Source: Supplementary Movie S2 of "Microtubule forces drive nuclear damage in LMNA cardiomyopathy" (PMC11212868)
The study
The authors developed an assay that films the nucleus in isolated adult heart muscle cells while they are electrically paced, to ask how contraction of the sarcomeres is passed on to the nucleus, and what the microtubules and the LINC complex (which links cytoskeleton to nucleus) contribute.

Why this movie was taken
It shows microtubules and nucleus together in a live adult rat cardiomyocyte, with no perturbation mentioned, stimulated at 1 Hz. Microtubules are labelled with SPY-555 tubulin and DNA with Hoechst. The colours are not stated; from their positions, orange is presumably tubulin and cyan Hoechst. In these cells a dense cage of microtubules surrounds the nucleus. Single panel, close view of one nucleus, 2D imaging. The printed clock runs from 00:00 to 00:00.572 (about 0.57 s); some frames in the file are repeats. Scale bar 2 µm.

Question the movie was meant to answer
What do the microtubules around the nucleus, and the nucleus itself, do during a stimulated contraction?

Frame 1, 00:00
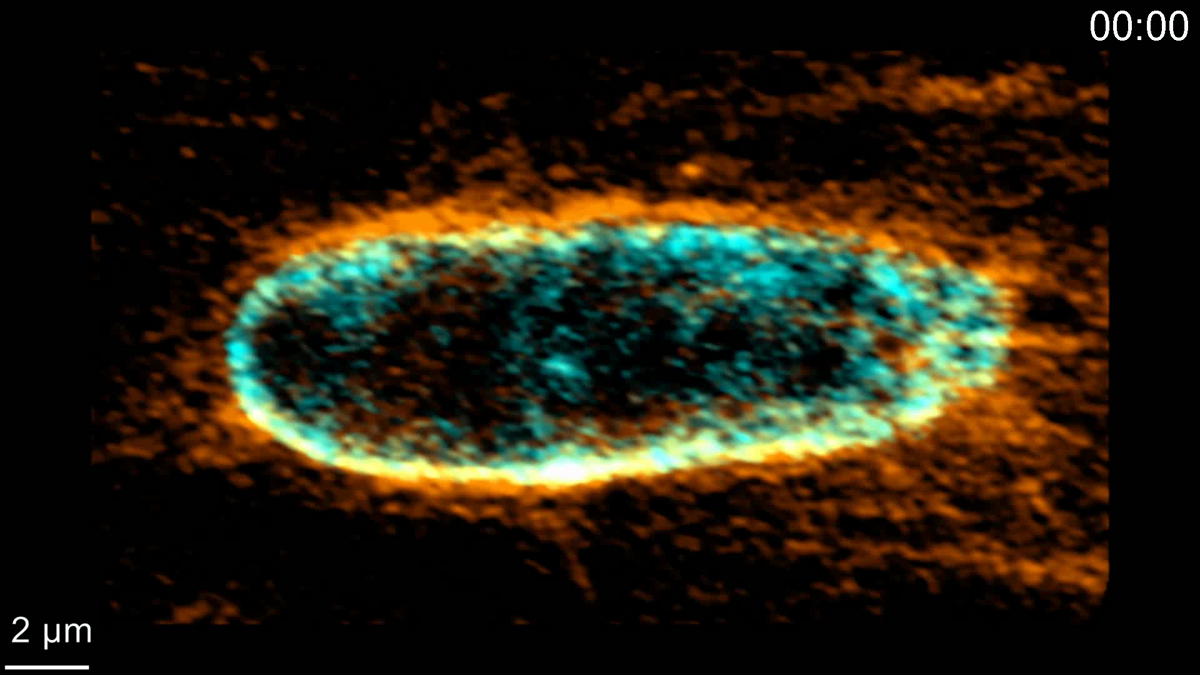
This heart muscle cell holds its nucleus between contracting myofibrils, wrapped in a cage of microtubules. With each pacing pulse, calcium released from the sarcoplasmic reticulum lets myosin pull on actin, so the sarcomeres shorten along the cell's long axis and the cell thickens; they then relengthen as calcium is pumped away. The nucleus can feel this through the surrounding cytoplasm and through LINC complexes, which span the envelope and couple the cytoskeleton to the lamina. Microtubules could pull on the nucleus, or bear compressive load as struts and shield it. The experiment asks how the cage and the nucleus deform together within one beat.

At clock 00:00 the nucleus is probably at rest: it is elongated, about 18-19 by 6 µm, with a largely smooth outline and no deep folds. One frame cannot confirm this, because neither sarcomeres nor calcium are labelled. Tubulin is densest against the long flanks of the nucleus, while sparser strands run roughly lengthwise beyond one pole, where they could transmit axial force. Hoechst is strongest at the nuclear rim, consistent with compact chromatin held at the lamina. The faint tubulin signal over the nucleus probably comes from microtubules just above or below it, or from noise, since microtubules do not normally enter an intact nucleus.

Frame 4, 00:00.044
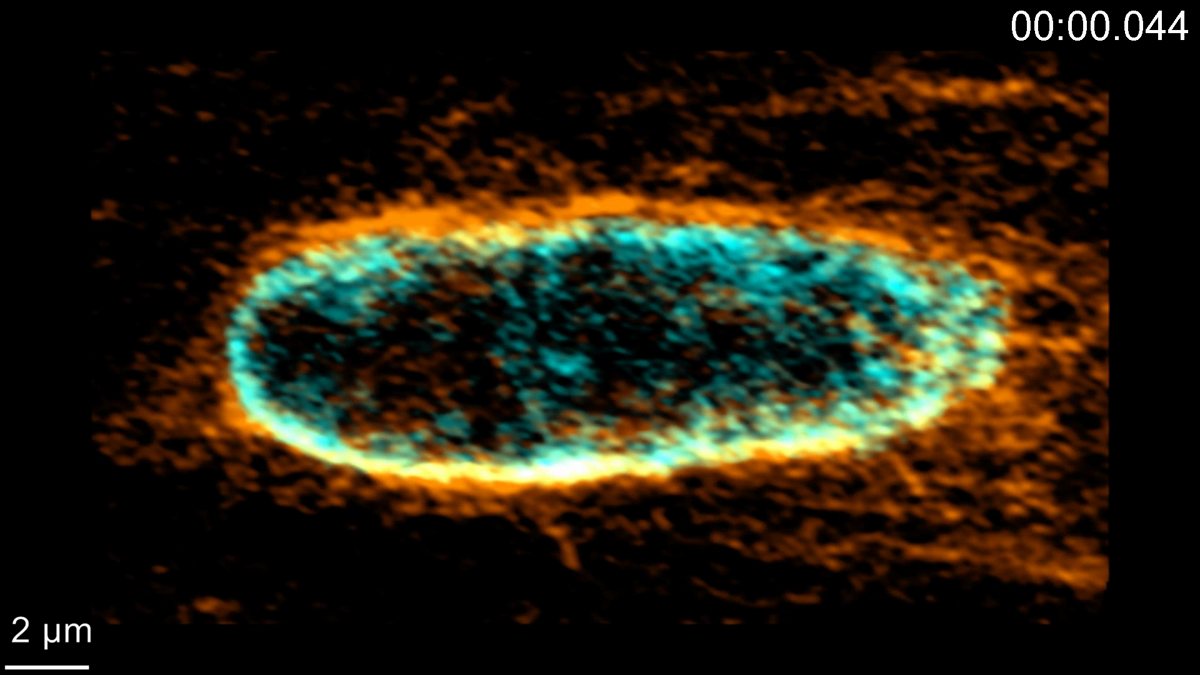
The nucleus and its microtubule cage are still essentially in their resting state 44 ms on, so little contractile strain has reached them yet. The nucleus keeps its length and width: one pole stays in place, and the other, facing the lengthwise strands, sits at most about 0.1 µm further in, which is too little to call shortening from one step. Its outline remains smooth, and the tubulin along both flanks still follows the envelope without buckling or pulling away.

The fine Hoechst and tubulin texture differs across the nucleus and nearby cytoplasm, but without a shared direction of movement. This is more likely noise or a slight focus change than chromatin or microtubules rearranging. A lag would be expected, since in paced cardiomyocytes calcium release and cross-bridge attachment usually take some tens of milliseconds to produce visible shortening. The moment of the pulse is not marked, though, so the cell could equally still be waiting for it. The stable shape supports the earlier reading that the nucleus started at rest.

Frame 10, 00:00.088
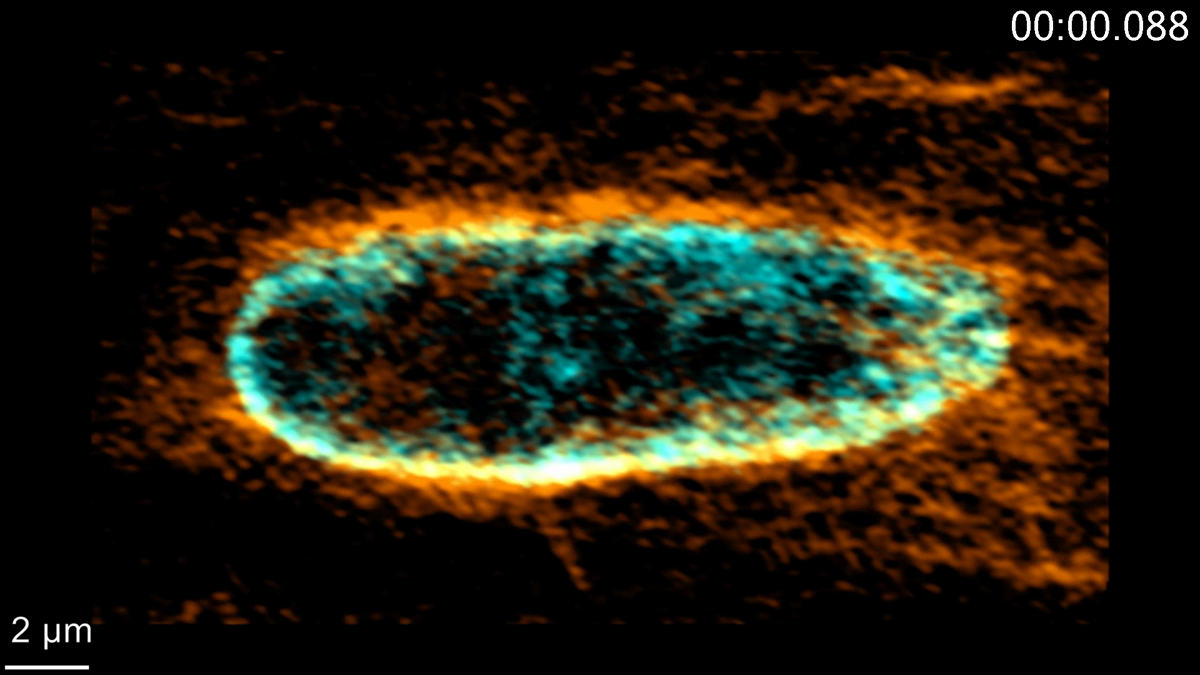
The nucleus still shows no clear contractile shortening at 88 ms: its poles remain about 18-19 µm apart and its flanks are not bulging outward. The pole facing the lengthwise strands is back near its starting position, so the tiny inward offset noted earlier was not the onset of compression. That pole now looks slightly more tapered, but by only about 0.1-0.2 µm, which a small focus change could also produce.

The cage still hugs both flanks, with no buckling. Beyond the tapered pole, the tubulin strands look less distinctly lengthwise and more oblique. Early sarcomere motion could be shearing or tilting them, but without a matching nuclear deformation, focus or noise explains this equally well.

A delay this long leans towards the cell still awaiting its pulse, because paced rat cardiomyocytes are usually shortening visibly within tens of milliseconds of stimulation.

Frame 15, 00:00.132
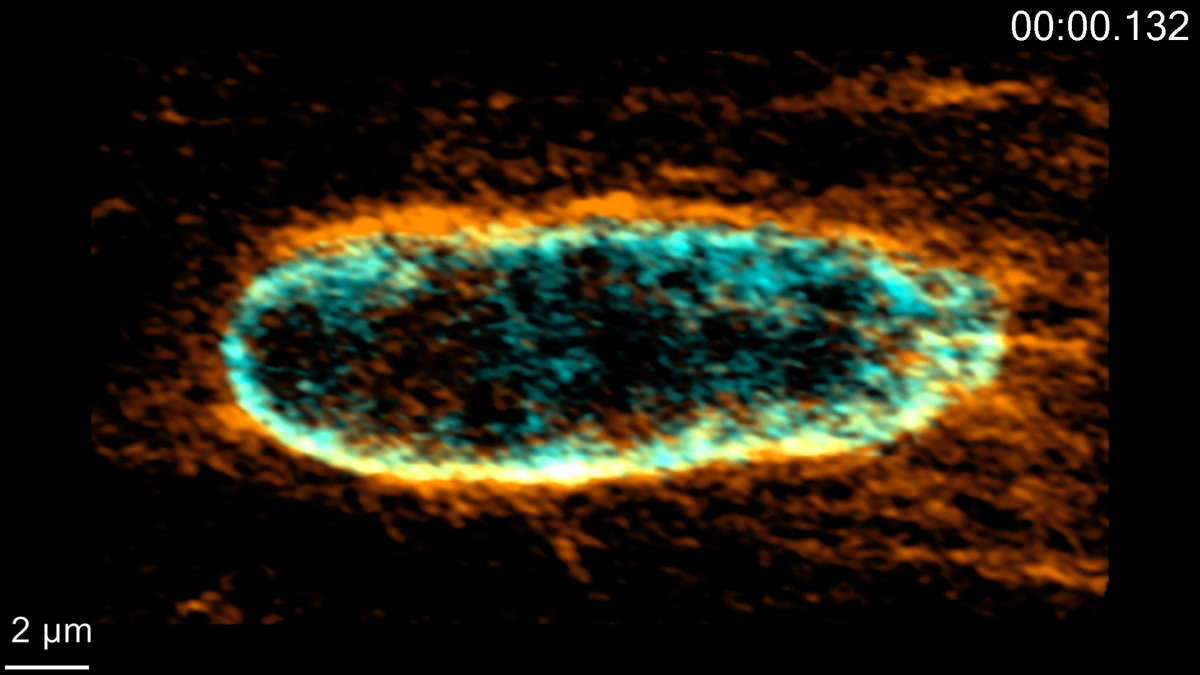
The nucleus still holds its resting length and width at 132 ms, so contraction has not measurably compressed it. Both poles sit about 0.1 µm further along the cell axis in the same direction, away from the lengthwise strands. If real, that is a slight shift of the whole nucleus, as uneven pull from the myofibrils at its two ends could cause, but it is no larger than the earlier jitter.

The tapered pole looks a little more knob-like, with a slight shoulder where it meets one flank. This could be the first local indentation of the envelope or a small focus change; it counts as strain only if it deepens.

Tubulin strands beyond this pole again look more lengthwise, including one meeting its tip, so the oblique look at 88 ms was probably not sustained shear. The cage stays against both flanks without buckling, which fits a cell still in diastole, probably before its pulse.

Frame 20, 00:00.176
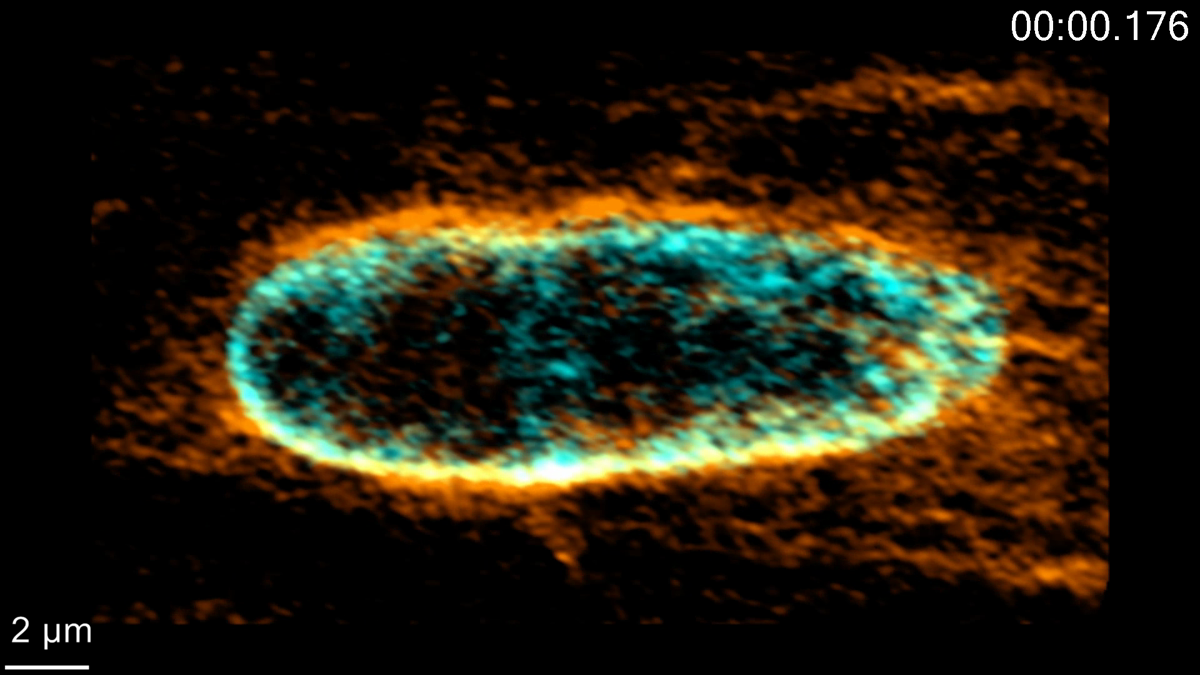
The nucleus is still at its resting shape at 176 ms, so the sarcomeres have not yet loaded it measurably. Its poles remain about 18-19 µm apart and its width is unchanged. The pole that had drifted away from the lengthwise strands is back by about 0.1 µm, so the whole-nucleus shift suggested at 132 ms was probably jitter, not uneven myofibril pull.

The shoulder at the tapered pole has softened rather than deepened, leaving a smoother, rounder end. That argues against a growing indentation of the envelope; a slight focus change is the simplest explanation.

The microtubule cage still hugs both flanks without buckling. The strand meeting the nuclear tip persists but now tilts slightly, while a short bundle leaving one flank obliquely keeps its place. Without coordinated displacement of these microtubules, the tilt alone is not evidence of strain. The cell is most likely still in diastole, awaiting its pulse.

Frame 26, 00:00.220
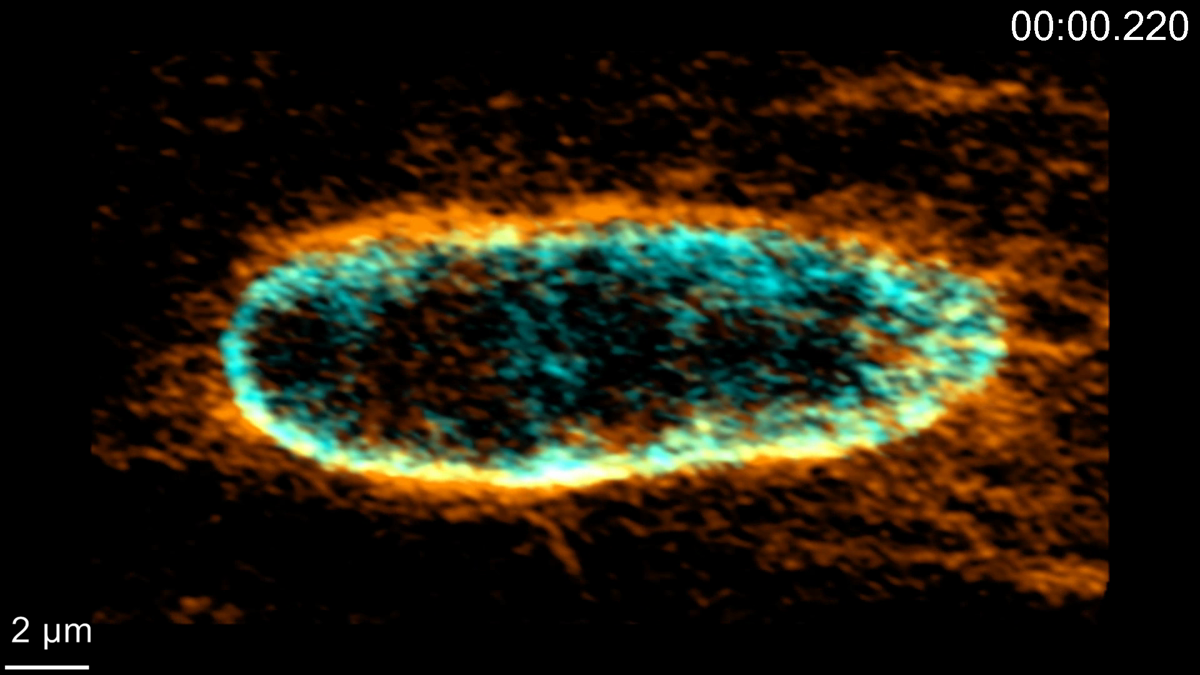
The nucleus is still uncompressed at 220 ms, so any sarcomere shortening has yet to load it measurably. Its poles remain about 18-19 µm apart. The one away from the lengthwise strands is at most 0.1-0.2 µm further out, the wrong direction for axial compression and within the earlier jitter. The nucleus is not clearly wider either.

The flank with the oblique tubulin bundle has a shallow hollow of about 0.2 µm beside the tapered pole, but it is no deeper than in earlier moments. It is therefore part of this nucleus's resting shape rather than a new dent made by myofibrils.

The cage remains against both flanks. The strand at the tapered tip still runs straight along the cell axis and the oblique bundle keeps its attachment site, with no buckling or shared displacement. Straight, undisplaced microtubules fit a cell still in diastole, before its pulse.

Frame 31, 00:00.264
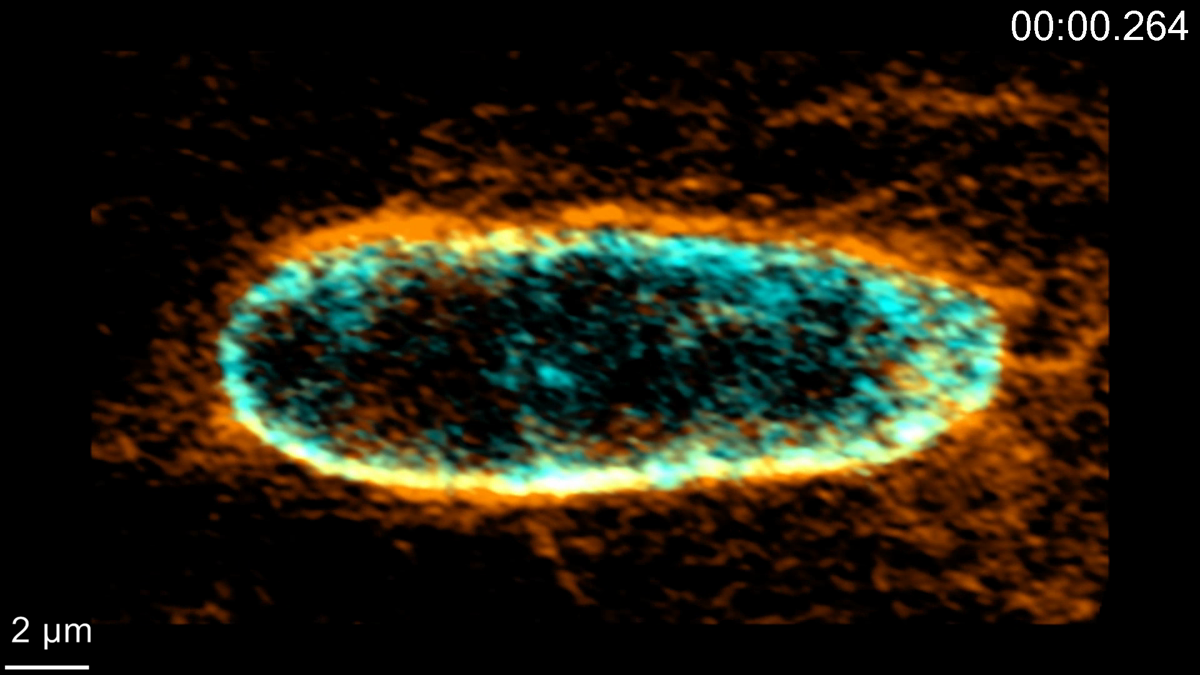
The cell has begun to move, although its nucleus has not yet shortened. Between 220 and 264 ms the nucleus and the surrounding microtubules shift sideways together by about 0.2 µm, toward the flank with the oblique bundle, after steps of no more than 0.05 µm. The tapered end moves about 0.4 µm and the blunt end only 0.1-0.2 µm, so the nucleus also tilts by roughly 1°. Sarcomeres elsewhere in the cell are probably starting to contract and swinging this region, though a passive nudge cannot be excluded from one step.

The nucleus keeps its resting length of about 18.6 µm, so axial load is not yet measurable. Its tapered pole is blunter, through early pressure or because the tilt brings a different part of that end into focus.

The microtubules show the clearest change. The strand that ran straight from the tapered tip now bends into a hook, and tubulin there is less lengthwise than in any earlier moment. Bending under end-to-end load would look like this, although a different strand may have come into focus. Along the flank opposite the oblique bundle, a clearer strand follows the envelope past the pole, more probably brought into focus than assembled within 44 ms. The cage stays against both flanks.

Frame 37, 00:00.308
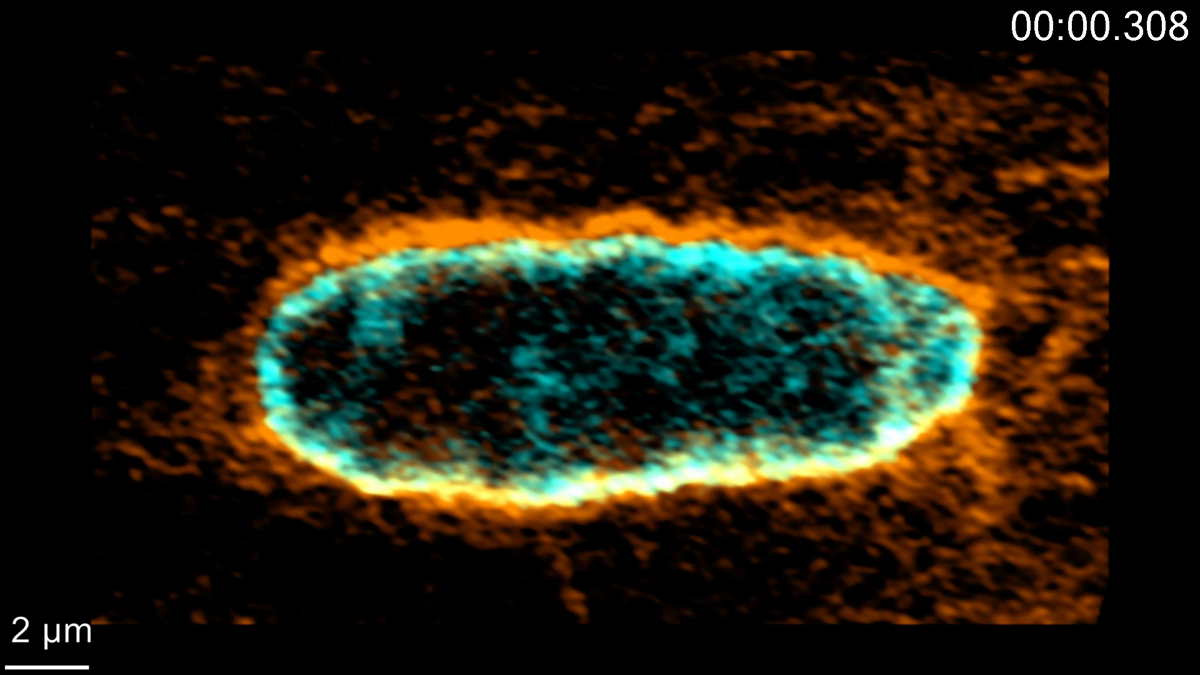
The sarcomeres have now loaded the nucleus: between 264 and 308 ms it shortens from about 18.6 to 17.2 µm, roughly 7-8%, far beyond the earlier jitter. Both poles move inward, the blunt one by about 0.8-0.9 µm and the tapered one by about 0.5 µm, so this is axial compression rather than drift. The sideways swing also continues by about 0.15 µm, so that earlier movement was probably the onset of contraction. Chromatin texture follows in a graded way, about 0.8 µm inward near the blunt pole, 0.1-0.2 µm at the centre and 0.4 µm the other way near the tapered pole, so strain reaches the nuclear interior. The nucleus widens by at most 0.2 µm, so it may be bulging out of the imaged plane or losing some volume.

The cage shortens with the nucleus and stays against it, which fits close mechanical coupling but cannot separate LINC-borne force from cytoplasmic pressure. Both flanks become finely wavy. Where the waves are clearest, opposite the oblique bundle, tubulin and Hoechst share the contour. Probably the envelope is wrinkling as slack appears, or sarcomeres are denting it.

At the tapered pole, tubulin now forms a compact transverse band against the envelope, and the hooked strand beyond it is bowed further. This fits microtubules bunching and bending as the cytoplasm ahead of the pole shortens, although the crisper Hoechst rim there suggests that the focal plane through this end has also changed.

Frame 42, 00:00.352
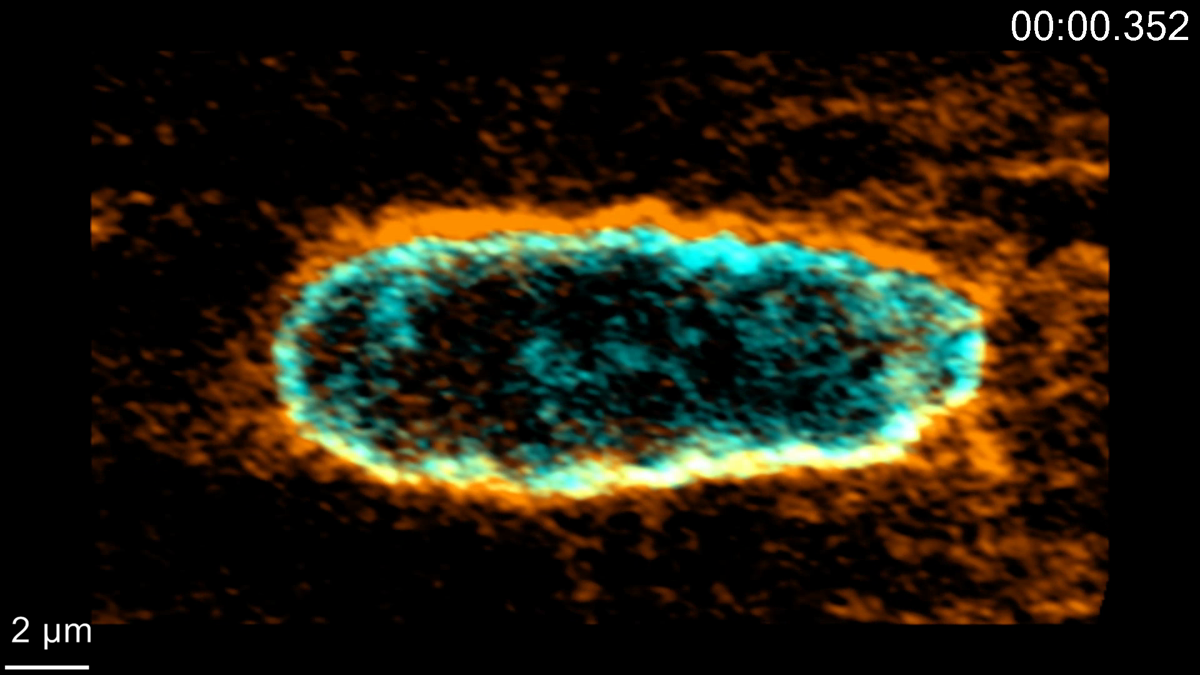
Contraction is still compressing the nucleus, but much more slowly: it loses about another 0.3 µm of length, to roughly 17 µm, against 1.4 µm in the previous interval. That brings it to about 9% below rest, probably near peak systole.

The two ends now behave differently mainly because the whole nucleus slides along the cell. The blunt pole advances inward by about 0.4 µm while the tapered pole moves outward by about 0.1 µm, and chromatin throughout moves in the same direction, by 0.3-0.4 µm in the blunt half and 0.05-0.2 µm in the tapered half. Only the difference between the halves is further compression; the shared part is probably unequal pull from the two ends of the cell. Sideways, the nucleus moves back by about 0.2 µm, undoing roughly half of its earlier swing, without widening.

The microtubule cage travels with the envelope. The waves along both flanks persist at the same places on the moving nucleus, which argues against noise, and Hoechst and tubulin share them closely on the flank opposite the oblique bundle. Toward the tapered pole there, crests lie about 1.6 µm apart, close to a contracted sarcomere and to the 1.5-1.9 µm wavelength at which microtubules buckle in contracting rat cardiomyocytes [PMC9633452]. The transverse tubulin band still caps the tapered pole, beside a sharper step in the other flank. The oblique bundle is no longer distinct; it probably left focus, since depolymerisation within 44 ms is unlikely.

